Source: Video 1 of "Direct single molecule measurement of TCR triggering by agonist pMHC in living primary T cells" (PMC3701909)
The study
The authors place live primary mouse CD4+ T cells on a glass-supported lipid bilayer carrying the adhesion protein ICAM1 and MHC loaded with peptide (pMHC), and follow single pMHC molecules to study their interaction with the T cell receptor (TCR).

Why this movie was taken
It illustrates the single-molecule imaging method. The T cells carry the 5c.c7 TCR; the MHC (I-Ek) in the bilayer carries the agonist peptide MCC labelled with the dye Atto488, one dye per peptide. Only this label is shown (grey-scale, single panel); the cell itself is not labelled. TIRF microscopy, 37°C. Each exposure is long (500 ms), so fast-diffusing molecules blur into the background while slow ones can appear as spots. The dye can bleach, so a lost spot may mean unbinding or bleaching. Caption: one frame every 3 s, 189 frames; this file has 28, so its real frame interval is unsure. No clock or scale bar is visible in the frames supplied.

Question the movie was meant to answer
With long exposures, which labelled pMHC molecules can be seen under the T cell, how do they move, and how long do they stay visible?

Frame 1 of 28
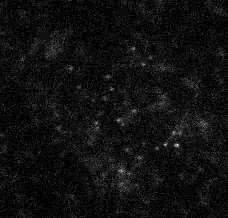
A CD4+ T cell is pressing its membrane against a bilayer that mimics an antigen-presenting cell: its integrin LFA-1 grips ICAM1, bringing its 5c.c7 receptors close enough to test I-Ek carrying the MCC peptide. A free pMHC diffuses quickly in the fluid lipid. Once a TCR binds it, the pMHC should take on the receptor's much slower motion, and in other work on T cell synapses, actin flow carries engaged receptors toward the contact centre. Binding is reversible, so the experiment asks how long each pMHC is held and where it travels.

Some pMHC already appears to be held: around twenty compact spots, scattered singly or in small groups, stayed put long enough during the 500 ms exposure to resolve, and most are probably single TCR-bound complexes. The diffuse patches between and beyond them fit unbound pMHC that wandered during the exposure. The brightest spot may be two complexes too close to separate, or one that barely moved, since each peptide carries one dye.

The spots occupy the middle of the field, probably beneath the unlabelled cell, without one dominant central cluster. One frame cannot show binding lifetime or direction of travel, nor exclude pMHC stuck in bilayer defects.

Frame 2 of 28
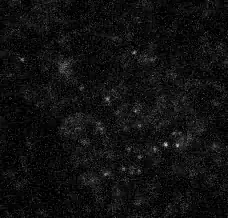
The T cell keeps hold of many of its pMHC across the interval, while the unbound pool reshuffles around them. More than half of the earlier spots have a likely partner at nearly the same place, including the two brightest, which hardly moved. The diffuse patches have instead dispersed and reappeared elsewhere, as expected of fast, unbound pMHC. This contrast supports TCR binding for the lasting spots, although nearly stationary ones could still be stuck to the bilayer.

Several of the likely pairs shifted slightly toward the middle of the contact from different sides, which would fit actin flow dragging engaged receptors inward. Two frames make this only a hint.

A few spots in the upper and central contact vanished, by unbinding or bleaching, and a new one below the centre probably marks fresh capture. The two brightest spots exchanged rank, so brightness alone is weak evidence for the paired complex I suggested earlier.

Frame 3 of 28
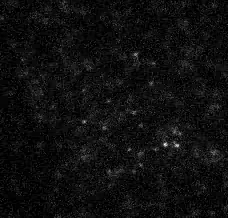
The T cell now seems to be carrying its bound pMHC inward. Spots that persisted in the upper contact stepped downward, those on the left stepped right, and at least one at the lower left moved up and right. Sideways drift of the whole sample would not make opposite sides converge, so this strengthens the earlier hint of inward transport. Actin flow dragging engaged TCRs is the probable cause, though the actin is unlabelled.

Transport is uneven: the two brightest pMHC on the right have hardly moved. Their receptors may be poorly coupled to the flow, or these molecules may be stuck in the bilayer.

New compact spots appeared in the left and upper-right contact, probably fresh captures. The left one arose where a diffuse patch had been, but the pMHC need not have come from that patch. Most persistent spots have now lasted three frames, while the diffuse patches again moved or vanished, as expected for unbound pMHC.

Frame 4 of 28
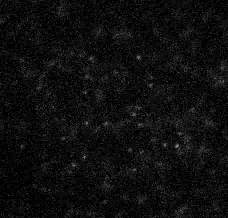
The T cell keeps drawing its bound pMHC inward while exchanging some of them. Spots in the upper contact stepped down again, two on the left moved right, and one low in the contact moved up, a third interval of convergence that sample drift cannot explain. Several nearer the middle barely moved, so transport may slow there, as reported for TCR in other synapses, though one left-central spot took a large step up and right.

The bright pair on the right stayed in place. The left member dimmed markedly, which could mean one of two overlapping pMHC unbound or bleached, but ordinary brightness fluctuation is as likely.

A few spots in the upper and lower contact were lost, while compact ones appeared at the upper left and lower left, probably new captures. One sharpened where a diffuse patch had been, as a pMHC slowed by binding would. They must persist to exclude brief pauses of free pMHC.

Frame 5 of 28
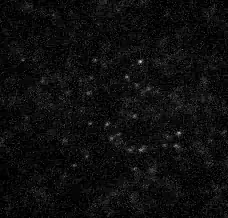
The T cell holds most of its bound pMHC through another interval and continues to carry many of them inward. In the upper-left and left contact, several compact spots stepped right by similar amounts; the bright upper one moved down, its neighbour to the right moved down and left, and two low ones moved up. Movement was smaller near the middle, again suggesting slower transport there, probably where actin flow weakens.

Three spots on the right, the bright pair and one just above, barely moved. Weak coupling to flow in that region is possible, but so is sticking to the bilayer. Both pair members are now dimmer while the one above brightened, so ordinary fluctuation explains the earlier dimming at least as well as loss of a second pMHC.

New spots in the upper-central contact and below the centre are candidate captures. One at the far lower left vanished, by unbinding, bleaching or escape of a briefly slowed pMHC. The large diffuse patch at the right edge dispersed, as free pMHC would.

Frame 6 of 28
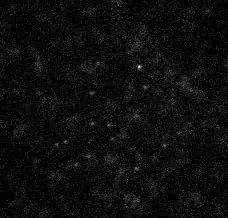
The T cell loses more bound pMHC than it captures in this interval, while the survivors keep moving inward. Two neighbouring spots just below the centre, two in the upper contact and the right-hand member of the bright pair are gone, and the spot above that pair has nearly faded. Spots elsewhere stay sharp, so a general focus loss is unlikely. Each loss could be TCR unbinding or dye bleaching. Losing the possibly stuck pair member does not settle its nature, because an immobilised pMHC can bleach too. Its left-hand partner remains, still unmoved.

The bright upper pMHC stepped down again, its lower-right neighbour probably moved left, and several on the left moved right. The stationary right-hand spot argues against whole-sample drift, so actin-driven transport remains the likely explanation. A compact spot at the left, beside an existing one, may be a new capture. Diffuse patches rearranged everywhere, as free pMHC would.

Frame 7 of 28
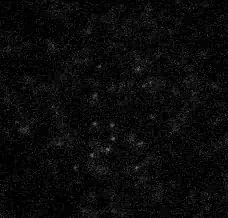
The T cell keeps hold of a core of bound pMHC and still draws most of them inward, while binding turns over around that core. In the upper contact, the bright pMHC and a fainter one to its left both stepped down. Several on the left moved right, including one low spot that also moved up. Two near the centre and low in the contact barely shifted, so movement remains uneven. One at the lower left seems to have moved slightly outward, unless a different pMHC replaced it.

The bright upper spot dimmed and broadened, perhaps because its receptor moved more during the exposure, though ordinary fluctuation could do this.

The last member of the stationary right-hand pair disappeared, through unbinding or bleaching. At the left, the neighbouring pair gave way to a diffuse patch, so the capture suggested there last frame may have been only a brief pause. Two spots below the centre, one sharper than the other, are new candidate captures.

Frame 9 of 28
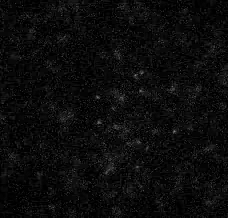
The T cell loses much of the cluster of bound pMHC in its lower-left contact, while several survivors still move inward. Two lower-left spots and the faint upper-left one faded first. Two nearer the middle then disappeared after shifting slightly right. Because other spots stay sharp, these look like separate unbinding or bleaching events. Another just above them blurred but is still held and edging right, so its receptor probably moved more during that exposure.

Two left-hand pMHC keep stepping right. In the upper contact, two neighbouring complexes now travel down and slightly right together, as receptors sharing one local flow would. One probably continues the earlier bright upper spot; the other looks newly captured, but I cannot say which is which.

On the right, a sharp spot reappears almost where one had sat above the lost bright pair. It may be the same pMHC after a dim or blurred exposure, or another held at that place, so it is not clearly a new capture. The low spot below the centre hardly moved now, but has crept up and slightly right since the first frame, so it is slowly carried rather than stuck. A bright arrival above it dimmed quickly, so its binding remains uncertain.

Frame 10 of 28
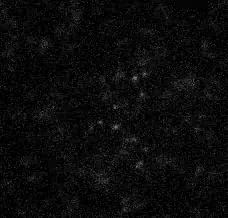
The T cell keeps its more central bound pMHC, which still edge inward, while pMHC furthest out on both sides fade. The upper of the two left-hand travellers is gone, by unbinding or bleaching. The right-hand spot has dimmed almost into the background; a spot at that place dimmed the same way two frames before it was last sharp, so this need not be a loss. The remaining left-hand pMHC took another small step right, and one in the upper-central contact moved down, so slow transport continues, probably by actin flow.

The two neighbouring upper complexes both moved down but spread apart sideways, which weakens my earlier idea that they share one local flow; each receptor probably also diffuses on its own.

The pMHC left of the centre that had blurred brightened and sharpened without moving, as if its receptor were held more still during the exposure, though a second pMHC could have joined it. The low spot below the centre broadened and shifted slightly inward. Diffuse patches reshuffled again, as free pMHC would.

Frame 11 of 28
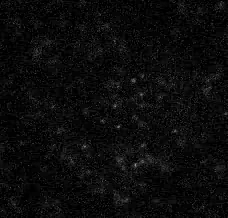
The T cell holds its central group of bound pMHC through the interval and keeps drawing the outer members inward. The two neighbouring upper complexes stepped down and left by nearly the same amount, so local flow probably carries both, with independent diffusion explaining last interval's spread. Two complexes left of the centre moved right, while two nearer the middle hardly shifted. Opposing steps again exclude sample drift and fit actin flow that weakens inward.

The left-central pMHC that had brightened is smaller and dimmer again, so nothing now supports a second pMHC having joined it. The broadened low spot now appears as a sharp spot with a fainter neighbour to its upper right; two nearby pMHC may explain its earlier width and apparent shift, so its movement over the last interval is uncertain.

A compact spot at the lower left is a candidate capture. The right-hand spot is visible again where it had faded, so the same pMHC may have been held throughout and only dimmed, although rebinding at that place would look the same. The spot just below the centre is gone, through unbinding, bleaching or release from a brief pause.

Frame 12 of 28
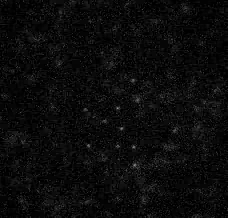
The T cell keeps its central group of bound pMHC and still pulls it inward. Four complexes left of the centre, including the lower-left candidate capture, moved right by similar small steps, while one in the upper contact moved down and left and broadened. The right-hand spot stayed put, so sample drift is unlikely and actin flow remains the probable driver. The complexes nearest the middle moved about as far as those further out, so the slowing toward the middle that I suggested earlier is not seen in this interval.

The lower-left candidate has now lasted two frames, which makes a brief pause less likely. The right-hand spot has kept its place, with dim spells, for most frames since the start, which suggests a receptor weakly coupled to flow or a pMHC caught in the bilayer. The low pMHC did not move now and its fainter neighbour is gone; its slow inward creep since the first frame argues against firm sticking.

One of the paired upper spots vanished, most likely the right one, by unbinding or bleaching. Sharp spots at the left and below the centre are new candidate captures, though one may be a fuzzy spot nearby that shifted left.

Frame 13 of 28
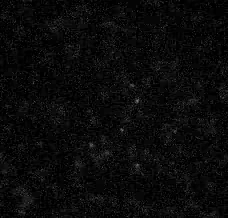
The T cell loses about half of its bound pMHC in this interval, the largest drop for several frames, and captures none that I can identify with confidence. Two long-held complexes left of the centre are gone, and so are the sharp spots at the left and just below the centre that included the latest candidate captures. Those candidates were therefore brief binding events or pauses of free pMHC. The image is slightly dimmer, so a weak spot could be missed, but neighbouring spots stay sharp; most losses are probably separate unbinding or bleaching events.

The survivors still move inward: the upper complex stepped down and the lower-left one right. The complex nearest the middle hardly shifted; followed back, it was probably among the left-hand spots of the first frames and has been carried steadily inward since, so its present pause comes at the end of a long journey. The one that had broadened sharpened again almost in place, so its receptor was probably just moving more during that exposure. The right-hand spot faded without moving, and the low pMHC shifted slightly right.

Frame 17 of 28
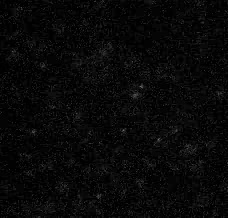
The T cell replaces some of its lost pMHC and carries the newcomers inward, while its most central complex has almost stopped. A new pMHC at the far left, faint at first, moved right in steady steps, so TCR capture and actin-driven transport are likely. Opposite it, the upper complex moved down, then slowed near where its lower partner had been before that partner faded. A sharp spot now beside it is probably a newer capture moving down and left.

The lower-left complex took longer steps right, then vanished. The low pMHC crept up and slightly right before it too was lost, completing a slow inward path that began in the first frame. Either loss could be unbinding or bleaching.

The central complex dimmed and recovered after shifting a little right and back. It had moved inward from the left for about a dozen frames, so its slowing here fits flow that weakens toward the middle; in other T cells actin flow is fastest at the edge and slows inward (PMC5778112). The right-hand complex also persisted: it brightened, dimmed and wandered slightly without net inward travel, as a bound receptor weakly coupled to flow might. Between these two, a new spot must last before it counts as binding.

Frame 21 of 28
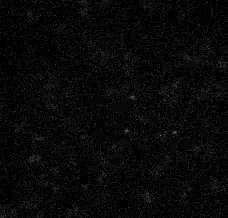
The T cell is down to three clearly held pMHC, and inward transport has almost stopped for them. The upper complex took one more small step left, then stayed nearly in place, which revives the idea that actin flow weakens toward the middle of the contact. The central complex only crept slightly right. The right-hand one brightened and dimmed repeatedly around almost the same position, so weak coupling to flow or sticking to the bilayer both remain possible.

The less established pMHC did not last. The far-left newcomer made a few small steps right, faded, and gave way to a diffuse patch. The spot beside the upper complex vanished within one frame, probably by unbinding or bleaching. The candidate between the central and right-hand complexes also disappeared at once; the faint patch and small speck seen nearby later do not show continuous binding.

Free pMHC still shifts as diffuse patches, but no new capture persists. Bleaching may be reducing the visible supply.

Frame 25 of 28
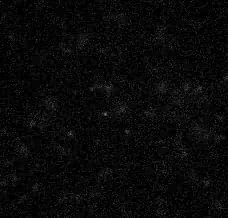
The T cell loses two of its three long-held pMHC and keeps only the central complex, while a new capture is probably forming beside it. The right-hand complex vanished first; the upper one dimmed and was lost a frame later. Either could have unbound or bleached, and the right-hand loss does not settle whether that pMHC was receptor-bound or stuck.

The central complex dimmed but barely moved. Followed back along its inward path, it has been visible for at least 22 frames and probably all 25, a minimum dwell time because bleaching can only shorten what is seen.

A compact pMHC up and left of it has lasted two frames with little movement, so TCR capture is likely. Earlier complexes crossing nearly the same part of the contact moved steadily inward, so either transport there has weakened or this receptor is not yet coupled to it. A companion above it lasted one frame, fitting brief binding or a pause. A faint left-hand spot that shows in some of these frames has sat at exactly the same place through most of the movie, so it is a fixed object rather than a capture. Another spot has just sharpened left of the centre and must persist to count. Visible pMHC therefore remains available, so bleaching has not exhausted the supply.

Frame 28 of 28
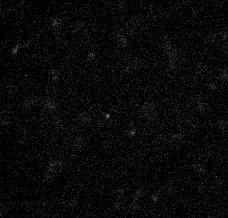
The T cell ends with two clearly held pMHC: the long-lived central complex and the newer one up and left of it. The newcomer has now lasted five frames, far longer than the brief pauses around it, so TCR capture is well supported. It sharpened after a blurred exposure, probably because its receptor was moving less.

The central complex has been visible for at least 25 frames and probably all 28, again a minimum dwell time. It was carried in from the left through the first half of the movie and has since crept. It broadened and moved right, most clearly in the last step, when its neighbour also shifted right and down. The two did not converge, so a little shared flow, receptor diffusion or slight sample drift could explain this; directed inward transport is not evident.

The candidate left of the centre vanished at once, as did several one-frame spots elsewhere, including one where the right-hand complex had been. These fit brief binding or pauses of free pMHC. Diffuse patches still reshuffle, so labelled pMHC remains available, though dimmer than at the start. From about twenty spots to two, the movie shows very unequal visible lifetimes, but cannot separate unbinding from bleaching.

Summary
A CD4+ T cell, held against the bilayer by LFA-1 binding ICAM1, samples agonist pMHC with its TCRs. Free pMHC diffuses too fast to resolve and gives shifting diffuse patches; TCR-bound pMHC moves slowly with its receptor and appears as a compact spot. In frame 1 about twenty such spots are scattered with no dominant central cluster. Through about frame 16 many complexes on opposite sides stepped inward, probably carried by actin flow, while a bright pair at the right hardly moved until lost by frame 7. Losses outpaced captures, with a sharp drop at frame 13. By frame 21 only three clearly held pMHC remained and the inward steps had fallen to about a third of their earlier size; after that no net inward transport is measurable. At frame 28 two remain: a newer one, and a central complex that probably began among the left-hand spots of frame 1. I give times in frames because the interval is uncertain: 3 s if frames are consecutive, about 20 s if they sample all 189. Spots seen in at least two frames lasted about six frames on average. For the same peptide and MHC bound to another TCR, AND, a mean visible dwell of about 24 s including bleaching was reported (PMC9718779), so 3 s fits better.

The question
The movie answers this partly. The visible pMHC are those slowed during the 500 ms exposure, most of them probably TCR-bound: about three quarters of frame 1 spots have a partner nearby in frame 2, six times the chance level, beside reshuffling patches. Many moved inward in small steps from opposite sides, faster far out than near the middle; a few stayed put, and the last survivors barely moved (frames 21–28). Visible lifetimes ranged from one frame to at least 25, and probably 28, for the central complex. These are not binding times: bleaching can shorten them, some one-frame spots may be pauses of free pMHC, and stationary spots may be stuck. The unlabelled cell and uncertain interval also prevent mapping its edge or giving speeds.

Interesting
1. Inward transport was uneven: many complexes moved, while the right-hand pair did not and a spot just above it came and went, wandering slightly, until frame 21. Receptors there may be poorly coupled to actin, or pMHC stuck; the wandering argues against firm sticking of that spot, unless several pMHC visited the place. I am fairly sure of the difference, unsure of the cause. Imaging labelled actin, adding latrunculin, and viewing pMHC without a cell would separate these.

2. The central complex outlasted all others. It moved inward for about a dozen frames and then slowed, as expected if actin flow weakens toward the middle, which is known in other T cells (PMC5778112). A late newcomer did not move where earlier complexes had, so flow may also have weakened with time. Its long life could reflect a stabilised TCR bond, rapid rebinding, or simply chance, since exponential lifetimes include long ones. Confidence is low with one example. Lifetimes mapped by position over many cells, with bleaching measured on immobilised pMHC, would test it.

3. Compact spots fell from about twenty to two while the diffuse signal, including that outside the contact, fell only by about half. Few lasting captures began after frame 12. The cell may capture less over time, or bleaching may remove held pMHC faster than fresh binding replaces it, because free pMHC can be resupplied from outside the illuminated area. The fall is clear; bleaching is probably part of it. Varying the interval between exposures, and starting illumination late in a contact, would distinguish them.

